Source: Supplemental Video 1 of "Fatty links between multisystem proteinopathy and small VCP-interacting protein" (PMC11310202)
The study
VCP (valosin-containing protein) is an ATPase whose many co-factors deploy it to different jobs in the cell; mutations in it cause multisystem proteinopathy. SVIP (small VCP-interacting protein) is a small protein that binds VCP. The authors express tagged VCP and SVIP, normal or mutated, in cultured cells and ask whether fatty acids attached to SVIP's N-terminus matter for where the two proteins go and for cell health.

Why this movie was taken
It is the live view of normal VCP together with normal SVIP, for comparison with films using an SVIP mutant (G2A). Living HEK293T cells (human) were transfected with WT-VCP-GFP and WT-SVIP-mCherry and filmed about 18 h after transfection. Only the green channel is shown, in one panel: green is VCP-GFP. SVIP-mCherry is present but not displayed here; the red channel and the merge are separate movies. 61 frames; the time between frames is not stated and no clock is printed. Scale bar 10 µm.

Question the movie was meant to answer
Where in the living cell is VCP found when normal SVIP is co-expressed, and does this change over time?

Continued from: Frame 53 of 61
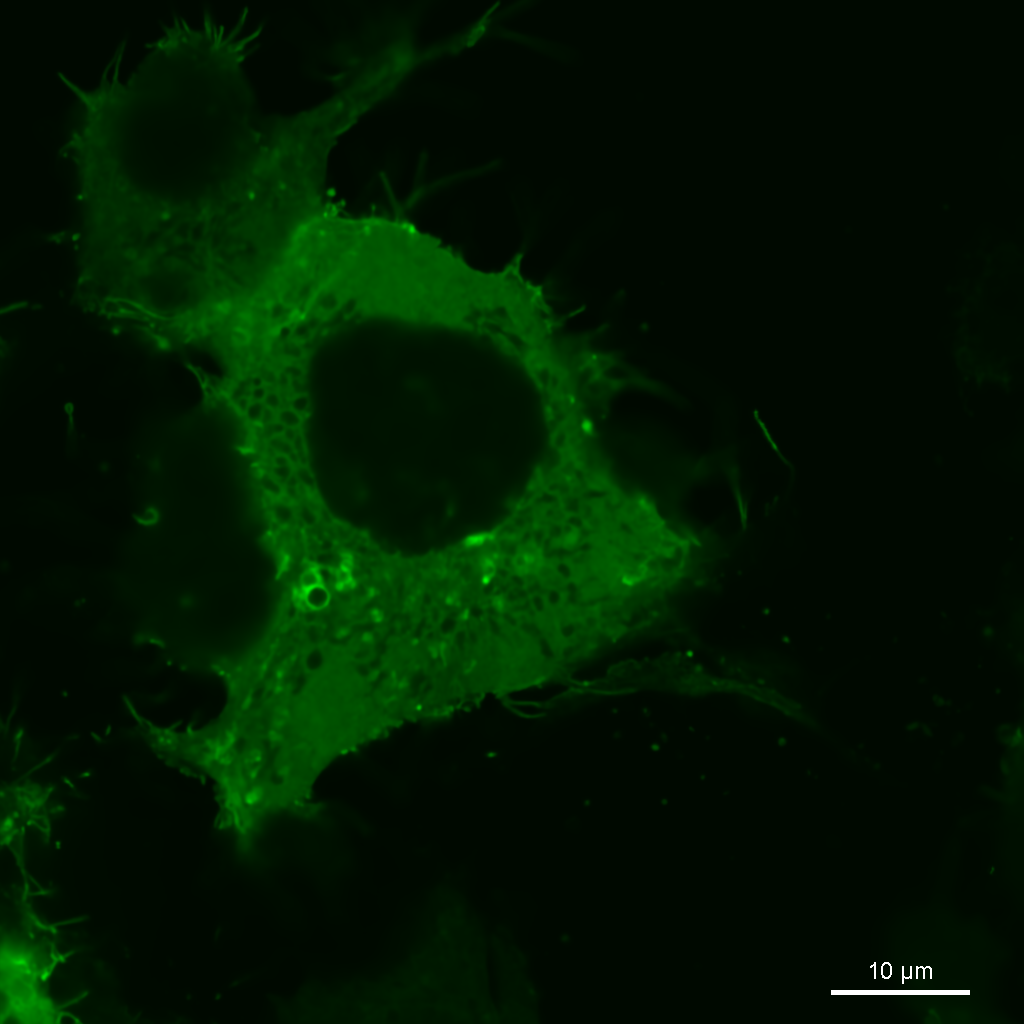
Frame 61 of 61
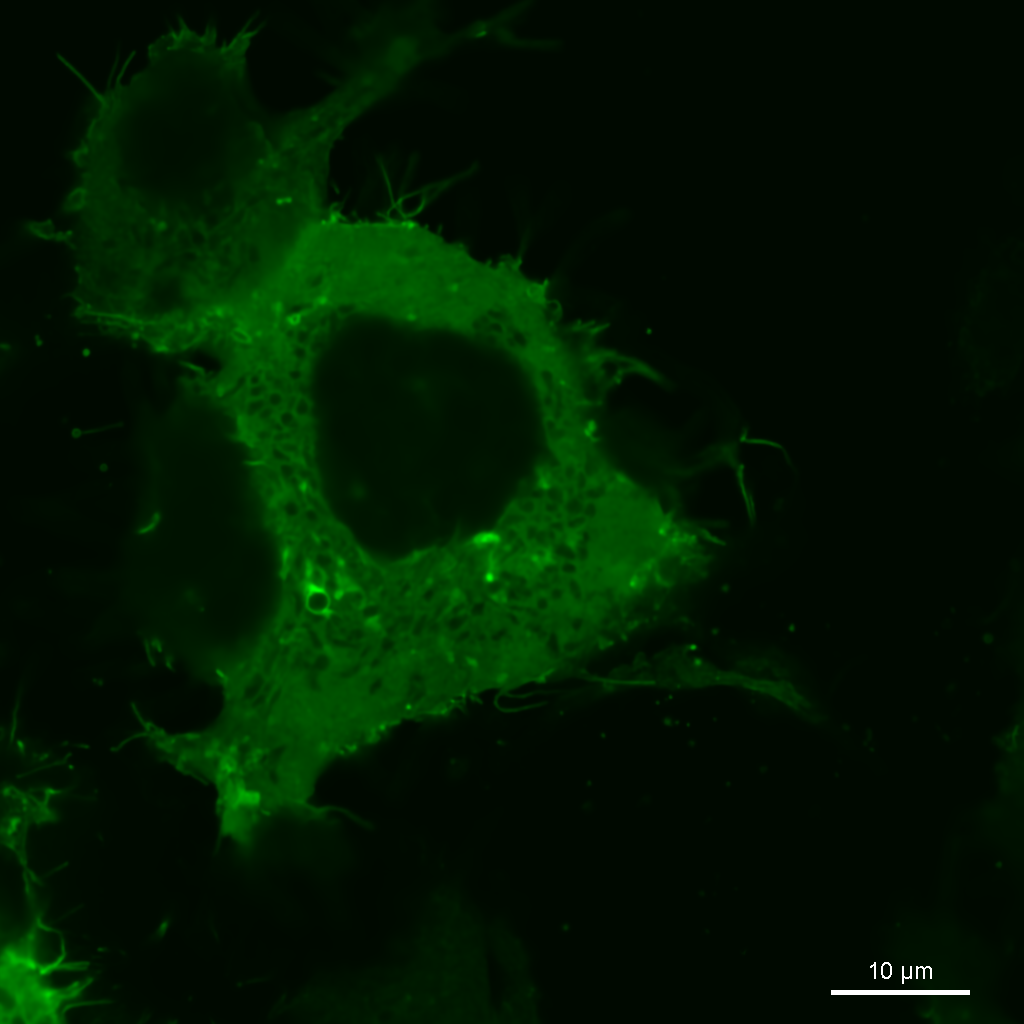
VCP stays bound to one vesicle with striking persistence while membranes around it reorganise. The lower ring of the former pair keeps its closed rim, dark lumen and diameter of about 1.6 µm throughout, but the bright material around it thins early into smaller, fainter rings and strands. At frame 59 a smaller ring, about 1.3 µm across, sharpens directly against it, then dims again. Its position suggests the old partner briefly returning to the optical section, which argues that the two never fused and that the partner had not dispersed, although another docked vesicle could look the same.

Under the nucleus, the flattened VCP-rich body thickens into a wedge and, late on, a thin stem links it to a spot below. This could be a tubule or small docked vesicles. On the opposite side of the nucleus, toward the neighbouring cell, a VCP-positive line brightens midway, becomes beaded, then shrinks to a short remnant, perhaps a tubule breaking up or a membrane fold.

Over the film, VCP co-expressed with normal SVIP thus remains cytosolic and membrane-associated, with little in the nucleus. The brightly coated perinuclear membrane in view has fallen to about a fifth of its starting area, while the cytosolic signal has changed by only about 5%. SVIP on those membranes falls by the same proportion in its companion film, so vesicles leaving the section, or both proteins leaving together, explain this better than VCP letting go of SVIP.

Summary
VCP is an ATPase whose co-factors direct it to different sites. In this HEK293T cell, co-expressing normal SVIP, it occupies two cytoplasmic pools. One fills the cytosol around organelles. The other coats perinuclear vesicles up to about 2 µm across, probably late endosomes or lysosomes, and brightens along parts of the cell edge. The nucleus is nearly empty of VCP.

Times are frame numbers, as the interval is unknown. From frames 1 to 16, the vesicle groups regroup and the cluster beside the nucleus reduces to one spot. That spot fades by frame 24, and a similar body appears there by frame 32, then fades again around frame 51. A neighbouring ring is gone at frame 29 and crisp at frame 30, and masses that look solid at frame 32 resolve into rings by frame 40, so movement in depth, crowding or tilting explains these changes better than collapse. At frame 48, two coated vesicles are pressed together with separate lumens, which suggests docking. One keeps its rim to frame 61; a smaller ring sharpens against it at frame 59, probably the partner. Brightly coated membrane falls to about a fifth of its starting area, mostly after frame 48, as the cell seems to shift through the optical section. Edge protrusions remodel throughout.

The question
With normal SVIP co-expressed, VCP is in the cytosol, on the surface of some perinuclear vesicles and along the cell edge, with very little in the nucleus (about 8–15% of the cytosolic signal, the small late rise probably out-of-focus cytoplasm). Frames 1, 16 and 48 show the rings best. The vesicles move and change, but the basic pattern holds to frame 61. Late on, bright vesicles become fewer. SVIP-mCherry on the same membranes falls in proportion and cytosolic VCP does not rise, so VCP is not selectively leaving SVIP-bearing membrane, though a focus shift cannot be separated from both proteins leaving together.

The movie answers the question partly. VCP's location is clear in this cell, but the vesicles are unidentified and the timescale is unknown. The companion films support a role for SVIP: SVIP-mCherry lies on the same rings, and with G2A-SVIP VCP shows no bright rims, even around large vacuoles. This agrees with HeLa cells, where SVIP needs its myristoylation site to relocate VCP (PMC3164199). Nuclei are just as empty with G2A, so nuclear exclusion does not depend on that site. VCP without added SVIP, and more cells, are still needed.

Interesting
First, VCP coats only a few vesicles, while many round cytoplasmic gaps have no bright rim (frames 16 and 48). SVIP-mCherry marks the same few, so the selection is probably made where SVIP attaches. What marks those vesicles is open: in other work VCP is recruited to permeabilised lysosomes (PMC6776906), so they may be damaged. In a companion LysoTracker film of another cell, many small VCP-positive vesicles hold the dye, but at least one large clear ring has little, so the large rings here may be endosomes or weakly acidic lysosomes. I am confident of the selectivity but not its cause. LAMP1, galectin-3 and a pH sensor imaged together would test this.

Second, VCP brightens in filopodia-like protrusions, including long hooked ones at frame 61. Acylated SVIP may bring VCP to the plasma membrane: SVIP is bright there too, and the G2A cells have mostly smooth, unenriched edges. Yet a few folded patches are bright even with G2A, so thin or folded membrane may add to the signal. I am moderately sure that VCP is enriched. A membrane dye and soluble mCherry for ratio imaging, in cells with untagged normal or G2A SVIP, would distinguish these.

Third, the cytoplasm capping one side of the nucleus stays smooth, with few organelle gaps, throughout. Similar smooth zones appear near the edges of cells in the G2A film, so they do not depend on SVIP's acylation. They could be actin- or glycogen-rich, or simply an effect of optical depth. The pattern is clear, but its meaning is a guess. Z-stacks with mitochondrial, actin and glycogen labels would help.

